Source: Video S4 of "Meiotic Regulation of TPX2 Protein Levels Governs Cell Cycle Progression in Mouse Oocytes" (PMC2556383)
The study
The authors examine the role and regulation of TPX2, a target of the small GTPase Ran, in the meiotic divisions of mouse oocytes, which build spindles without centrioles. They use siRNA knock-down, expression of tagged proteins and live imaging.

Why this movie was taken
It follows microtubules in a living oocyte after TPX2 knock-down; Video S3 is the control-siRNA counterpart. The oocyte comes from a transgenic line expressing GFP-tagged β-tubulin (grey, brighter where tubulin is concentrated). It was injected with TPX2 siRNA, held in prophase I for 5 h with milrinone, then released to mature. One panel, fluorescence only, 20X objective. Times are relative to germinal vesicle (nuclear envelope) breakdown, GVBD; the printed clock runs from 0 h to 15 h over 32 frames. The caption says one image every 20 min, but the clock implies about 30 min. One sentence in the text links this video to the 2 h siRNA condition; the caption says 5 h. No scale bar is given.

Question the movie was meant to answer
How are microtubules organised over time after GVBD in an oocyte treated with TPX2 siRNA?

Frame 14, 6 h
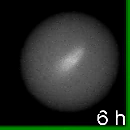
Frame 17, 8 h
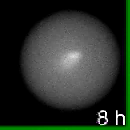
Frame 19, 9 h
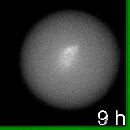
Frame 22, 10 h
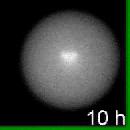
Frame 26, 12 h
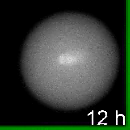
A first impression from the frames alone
Delayed, hours-long loss of an already elongated array, rather than failure to assemble. Seen: the array elongates by 3-4 h and is still substantial at 6 h. It then shrinks as a share of the cell's tubulin (about 5% at 6 h, 3% at 9 h, 2% at 12 h, 1.4% at 14-15 h, from the notes), while the undivided cell stays round. Known: mouse oocytes accumulate or activate many spindle factors during meiosis I. Inference: early assembly may run on residual TPX2 or TPX2-independent MTOC nucleation, with a separate TPX2-demanding maintenance phase opening around 6-7 h, perhaps when TPX2 would normally have built up. Gradual failure of an array that was too small from the start is an equally live alternative.

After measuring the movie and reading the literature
Spindle forms, then shrinks, without TPX2
In one mouse egg cell with little TPX2 protein, a thin spindle forms, holds for about six hours, then shrinks to a small aster, much as the authors themselves report.

The TPX2-depleted oocyte in Video S4 builds an elongated spindle and then loses it. The count is one knock-down and one control oocyte. No other movie shows tubulin under the same knock-down, so repetition is untested, as is the cause: TPX2 was not removed acutely, nor measured over time.

What is seen: the array holds about 6% of cell fluorescence at 3 h, about 5.5% until 6.5 h, 2.8% at 8 h and 1% at 14-15 h. Its length falls from about 45 pixels to 16, in a round cell of constant size. A plateau followed by loss fits better than a single decay in every window tried. The break is 6.5 h over 3-8 h but 5.5 h over the whole movie; the same fit finds the control's division at 7.6 h.

The fall is not a display effect. Brightness rises later, but the main step comes first, raw signal drops fivefold overall, and blurring up to four pixels does not reproduce it. Absolute percentages depend on an unknown background offset.

The control holds 8-9% until it divides at about 8 h. Between 3 and 6.5 h both cells decline slightly at similar rates, so I find no collapse peculiar to the knock-down in that period. The control is not arrested, and so does not exclude slow decay during arrest.

The title's contrast, delayed loss rather than failed assembly, is partly right. Length is normal at 3-6.5 h, but the array is thinner and holds less tubulin at every threshold and offset tried. Weak assembly that becomes insufficient as meiosis advances explains this most simply. TPX2 normally rises through meiosis I, is nearly absent here, and restoring it prevents collapse. The sharp step fits a separate maintenance phase too, but one cell cannot decide.

The paper reports the event: a bipolar array forms, begins to collapse 3-5 h after GVBD and ends as small asters. Figure 4A shows this oocyte hourly. The Discussion proposes that TPX2-dependent assembly is gradually required. A later mouse study also finds collapsed or aster-like spindles after TPX2 depletion. What remains new is a time curve, the thinner array, and a somewhat later onset in this cell. Timing varies: in Figure 5D another depleted oocyte's chromosomes bunch by 6 h, against 11 h in S6.

The observation is real and already published. I score it low.

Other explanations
1. A discrete maintenance phase needing TPX2 that opens at about 6-7 h (0.2). For: onset 6.3-6.5 h in short windows, no excess decline before it. Against: the array is already deficient, the paper gives 3-5 h, and a threshold crossed by a weak array would look the same; n = 1.
2. Residual TPX2 running out (0.05). TPX2 is undetected in prophase, leaving little stock; not measured over time, so not excluded.
3. Decay of an oocyte held in metaphase I, or light damage (0.07). S3 divides, so it is not a matched arrested control. Against: rescue, and fixed oocytes arrested in meiosis I reach the same end state (86% with few microtubules). The statement that arrested controls looked normal is data not shown and comes from the TACC3 siRNA experiment, so it is only indirect.
4. Focus, tilt or display change as main cause (0.03). Against: a check tests. They may add jitter at 10-12 h.

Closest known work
Nearest: PMC2556383 (opened, source), same cell, same assembly then collapse. Left as new: a time curve, a thinner array at equal length, and an onset of about 5.5-6.5 h in this cell instead of 3-5 h.
PMC9769001 (passages opened): TPX2 morpholino in mouse oocytes, meiosis I arrest, absent or aster-like spindles; scored by immunofluorescence in those passages, so no delay shown.
PMC8102010 (passages opened): Aurka knockout mouse oocytes, collapsed poles, short spindles; different protein.
PMC8963883, PMC9757581 (abstracts only): acute removal of dynein or ZYG-9 from formed C. elegans oocyte spindles; the kind of test missing here.

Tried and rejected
Rescaling as the cause (raw signal drops before the brightness change); modest defocus (blur test); tipping (peak falls with length); division-linked loss (S4 never divides). An early decline specific to the knock-down was considered and dropped: the control declines at a similar rate over 3-6.5 h. A single exact onset was dropped: it moves with the fit window. S6 was not used to time spindle collapse (another oocyte, no tubulin), nor S7 and S8 for tubulin share (signal is tagged TPX2).

